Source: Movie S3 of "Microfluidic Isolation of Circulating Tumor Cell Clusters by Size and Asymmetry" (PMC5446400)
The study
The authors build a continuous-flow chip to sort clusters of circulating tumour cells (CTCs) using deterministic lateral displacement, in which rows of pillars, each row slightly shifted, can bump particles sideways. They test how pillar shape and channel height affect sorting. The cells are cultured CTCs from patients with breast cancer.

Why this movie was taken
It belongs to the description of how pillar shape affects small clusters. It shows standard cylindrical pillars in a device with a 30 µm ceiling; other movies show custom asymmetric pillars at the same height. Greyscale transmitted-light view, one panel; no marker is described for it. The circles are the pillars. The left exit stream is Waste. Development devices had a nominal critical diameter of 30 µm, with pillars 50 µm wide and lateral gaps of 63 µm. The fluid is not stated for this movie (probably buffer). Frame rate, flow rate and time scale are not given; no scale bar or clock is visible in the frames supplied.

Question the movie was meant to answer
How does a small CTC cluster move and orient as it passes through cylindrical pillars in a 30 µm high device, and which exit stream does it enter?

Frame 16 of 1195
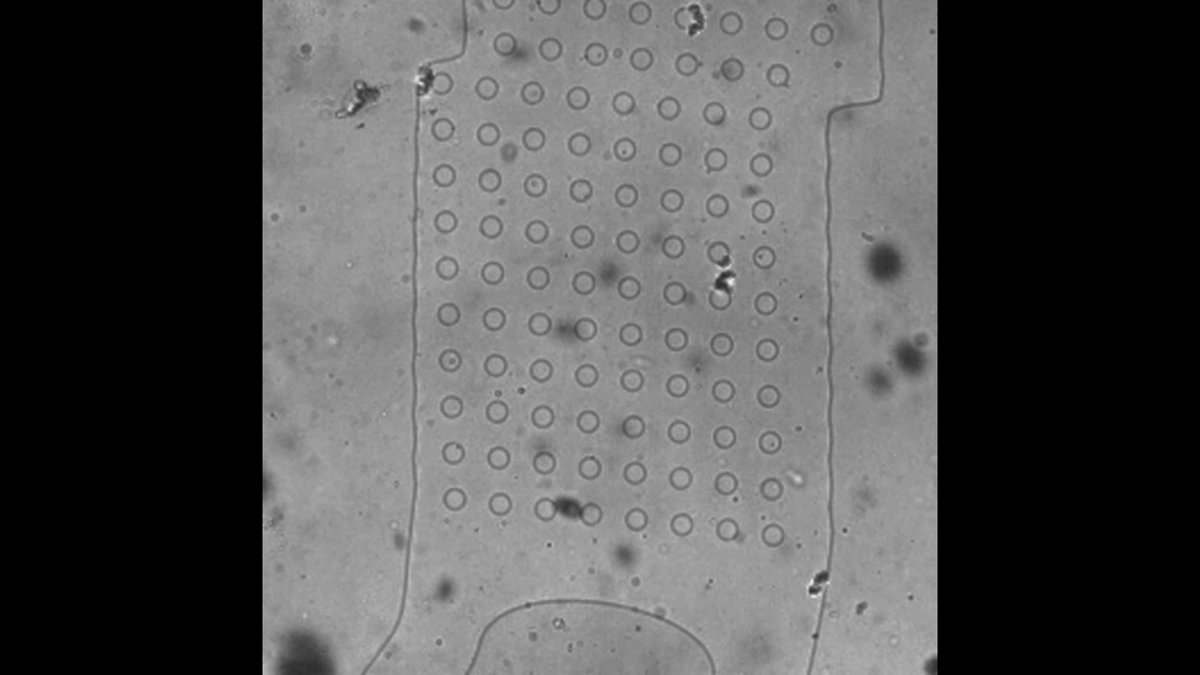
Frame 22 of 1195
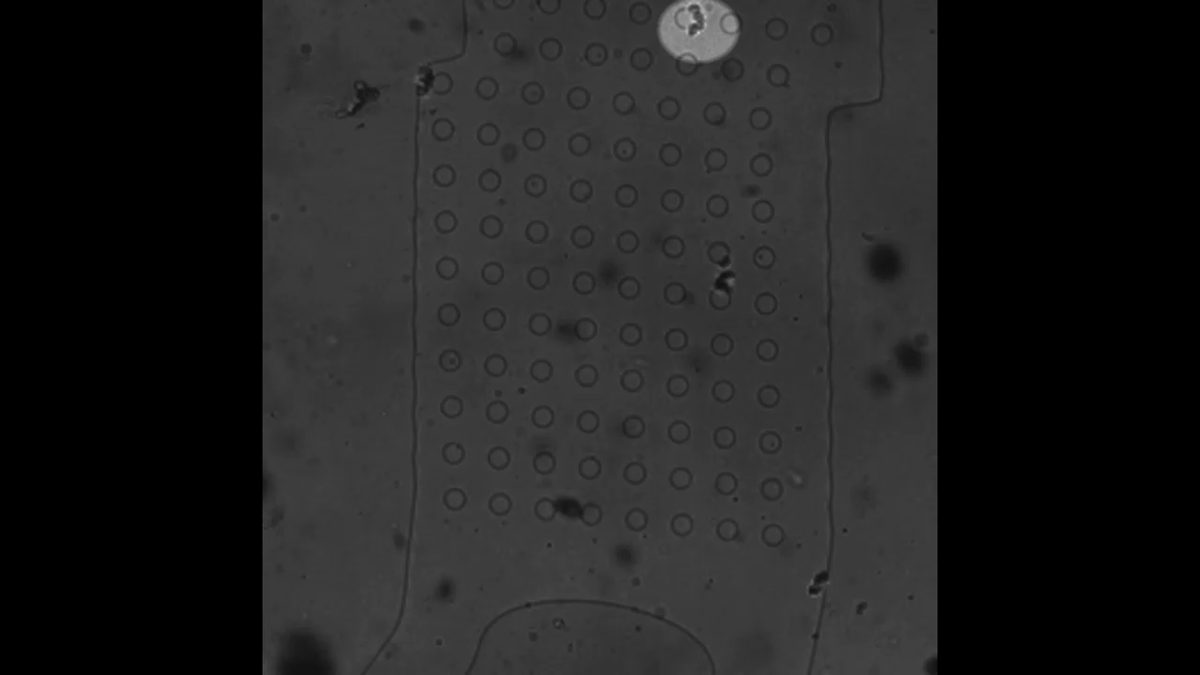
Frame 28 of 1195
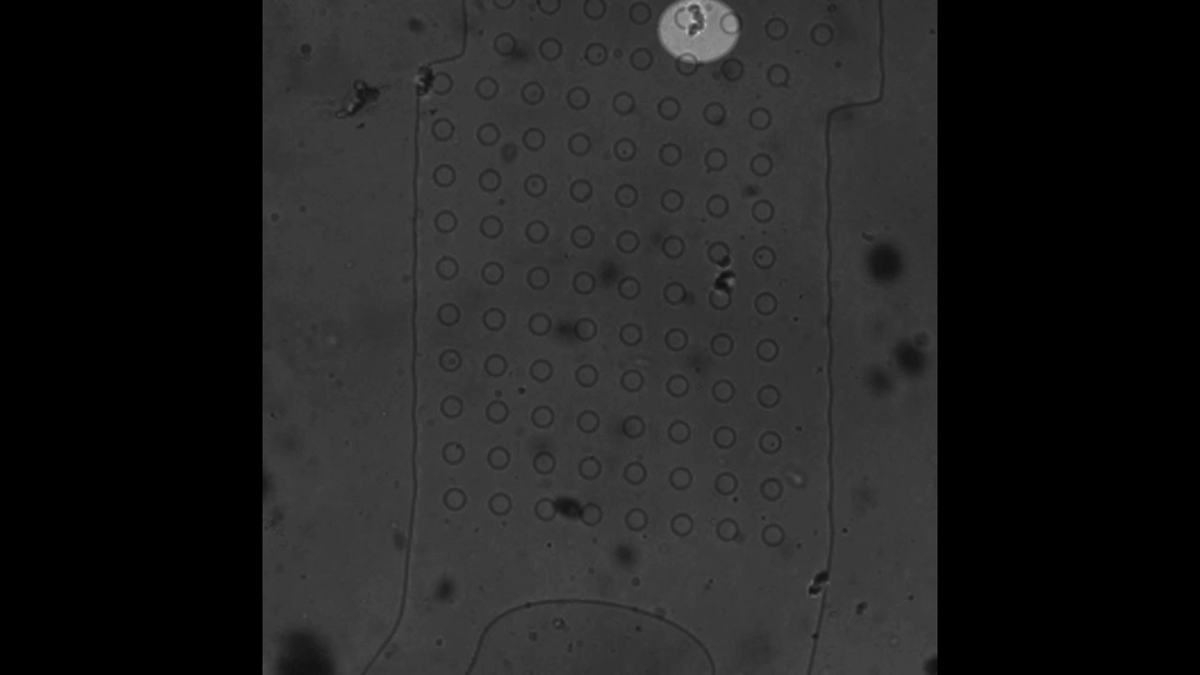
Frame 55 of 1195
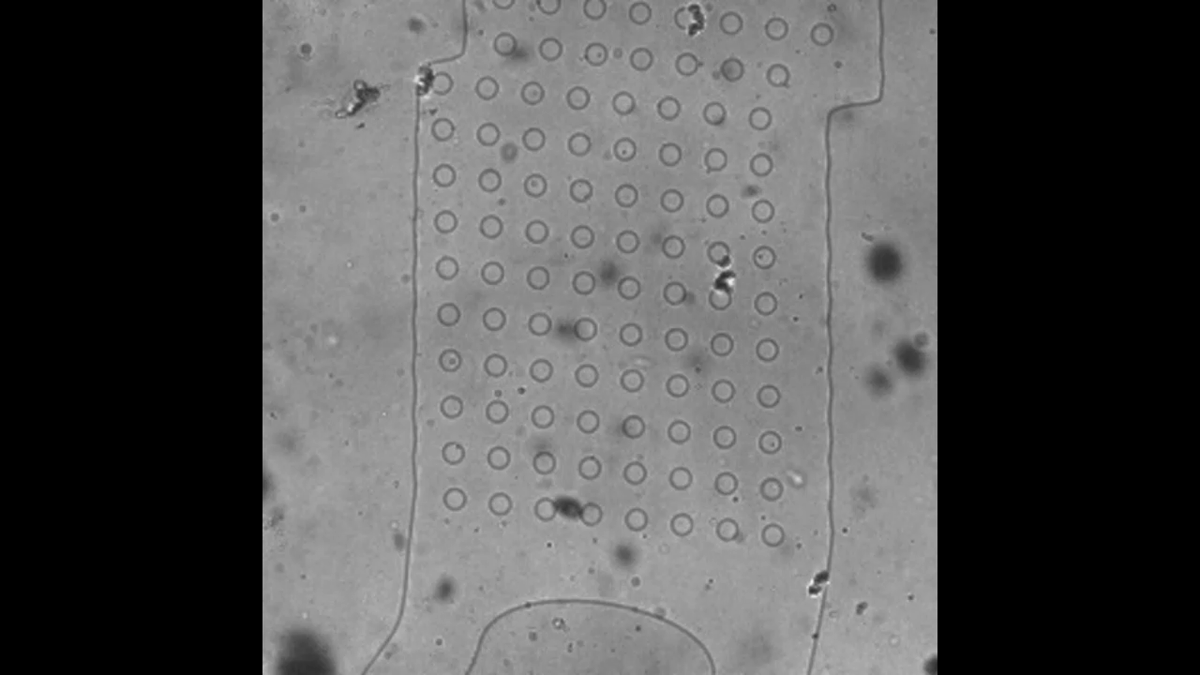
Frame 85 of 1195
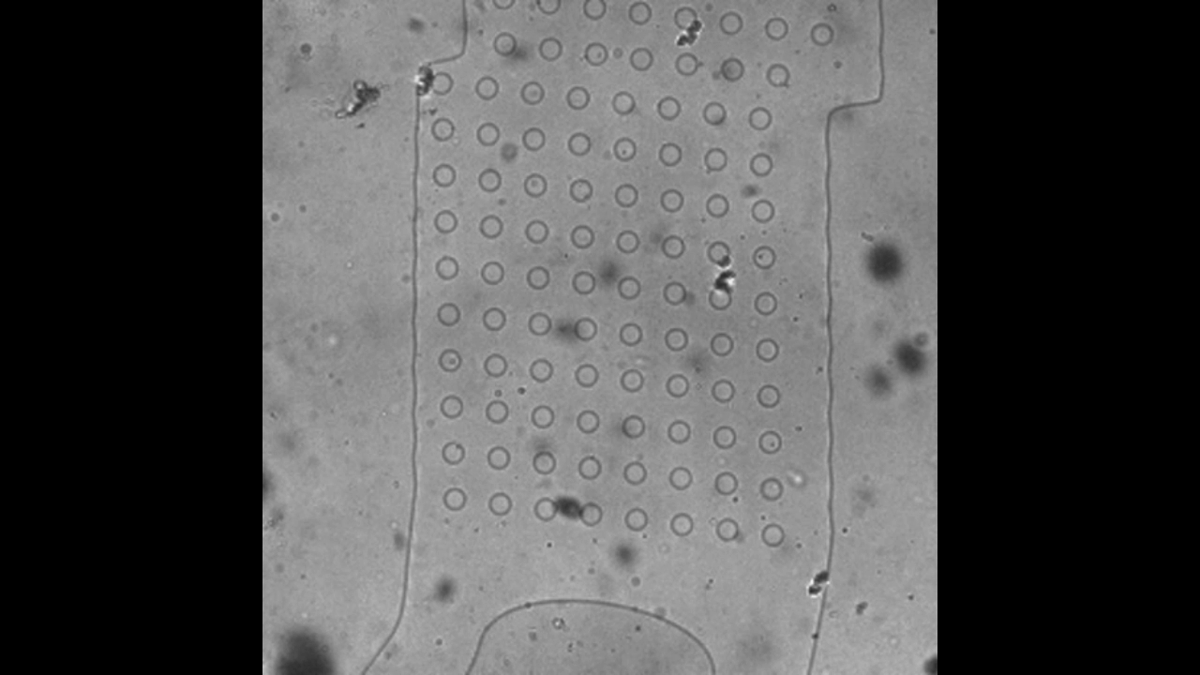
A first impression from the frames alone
The cluster's direction of turn follows the side on which it passes each pillar, so small net rotation may be a result of zigzagging rather than its cause. When the cluster passes on the side away from Waste, its leading end swings toward Waste (clockwise as viewed: frames 16-85, 205-273, 430-512). When it passes on the Waste side, it turns the other way (137-171, 273-342, 586-615, 785-847). In mid-gap (649-717) it keeps its tilt. This is what wall shear from the nearer pillar should do. Because this cluster alternates sides, its turns largely cancel. A cluster that stays on one side would add up turns of one sense, as in the authors' asymmetric-pillar movie. The caption blames minimal rotation for failed sorting. This pattern allows the reverse: losing the displaced side may be what keeps rotation small. The turn directions are read from frames; the causal reversal is inference.

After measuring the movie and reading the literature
Cell cluster turns according to pillar side passed
A small clump of tumour cells drifting through round pillars turned one way when it passed close on one side of a pillar and the other way on the other side (8 of 8 close passes), so its turns partly cancelled; whether this explains why it was not sorted is untested.

The causal claim comes first because it could not be tested. No movie analysed holds a cluster against one side of round pillars for many rows, and there is no flow field. The only available test, order of events at three lane changes, is mixed: rotation clearly follows the change in 1 of 3; in the others slow anticlockwise turning begins before the crossing. Before the first two, clockwise turning had already tipped the leading end toward Waste. Rotation could therefore be cause, consequence or both.

The observation itself holds. The cluster in S3 is a short, bending chain of cells. In 8 of 8 close passes its turn sense matches side: clockwise on the side away from Waste (+27 to +84°), anticlockwise on the Waste side (-77 to -151°). Abeam of pillars the sign agrees in 96% of frames, but between rows agreement falls to 76% upstream and chance downstream. In two nearly mid-gap rows it turned about 0 and -19°. This is one cluster, and the distance cut was chosen after seeing the data.

In S1, with round pillars and a higher ceiling, a doublet agrees in 7 of 8 close passes; one goes against, and two of the eight have steps too large for a secure sign. Further from pillars it is mixed. In S2 and S5, with asymmetric pillars, 3 of 3 clusters stay on the away side and turn almost only clockwise (442, about 1135 and about 961°).

Shear beside the pillar is the natural explanation, but inferred: contact and bending would give the same sign.

The caption's 'minimal rotation' needs a qualifier. This cluster turned about 817° in all, with about 177° net left, so the small net is largely a matter of changing sign; 'largely cancel' is slightly strong. The paper's Fig 1g labels the round pillar 'No Rotation'. In the authors' favour, close away-side passes in S3 turned the cluster about 51° on average, less than a typical row in S2 or S5; against them, the S1 doublet made away-side turns of +110 and +304°. Small debris in S3 also drifted toward Waste, less steeply than the cluster inside the array, so low effective size could account for the exit whatever the rotation.

The passages I read measure no angles and state no side rule. Coupling of cell dynamics and lane changes is known for red cells (PMC5052630). What remains is a repeated, mechanically expected rule in five clusters, two of them among round pillars, useful as a caution about what 'minimal rotation' shows.

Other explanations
1) Authors' reading, round pillars rotate clusters little. For: four close away-side passes in S3 average about +51°, against roughly 110-170° per row in S2/S5. Against: 817° unsigned in S3; +110 and +304° in away-side passes of the S1 doublet. Clusters and pillar sizes differ, so uncontrolled. A weaker form (less turn per pass) about 0.4, and compatible with the side rule.
2) Effective size simply below the critical diameter, so the cluster zigzags whatever its rotation. For: small debris in S3 also drifts toward Waste (dx/dy -0.03 to -0.13 for tracks inside the array, -0.30 to -0.38 near the exit, -1.31 largely past it). Against or unexplained: the cluster drifts more steeply (-0.24) than debris inside the array. About 0.5 for the Waste exit; says nothing of turn sense.
3) Contact: pivoting or chain bending on head-on pillars (frames 529-617, 737-833). Same sign as shear; cannot be separated here. About 0.5 as contributor.
4) Following curved streamlines only: predicts turns undone by the end of each pass; 27-151° remained in the 8 close passes. About 0.1 as sole cause.
5) Tracking or editing artefact: turns are visible by eye. Below 0.03 for S3; higher for individual S1 passes.

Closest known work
PMC5052630 (opened by keyword passages) is nearest: red cells in pillar arrays, where lane swapping follows from interplay of cell dynamics (tumbling, flow-rotation) with local flow, and position and orientation after a swap decide the next. Same: rotation and lane changes are coupled. Left as new, within the passages read: a per-pass turn-sense-by-side record for tumour cell clusters, in few clusters.
PMC5446400 (source, passages read): rotation by asymmetric pillars, no side rule found.
PMC12113680, PMC4785430, PMC6630740: openings seen in searches only. Zeming 2013 on I-shaped pillars: seen only as a reference in a check.

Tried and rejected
Reversible streamline following as sole cause: net turns remain. Chance agreement: no circular shift matched. The reader's refuter (a bumped round-pillar cluster with no accumulated turn): the long stretch of little turning in S1 (frames about 830-1097) runs near mid-gap, so it neither refutes nor supports. First S1 crossing script failed, rerun as a check with frames of aspect below 1.3 removed. A dark blob near (569,507) was removed from the pillar list. My earlier statement that turning followed the side change in two lane changes was too generous and is corrected to one.

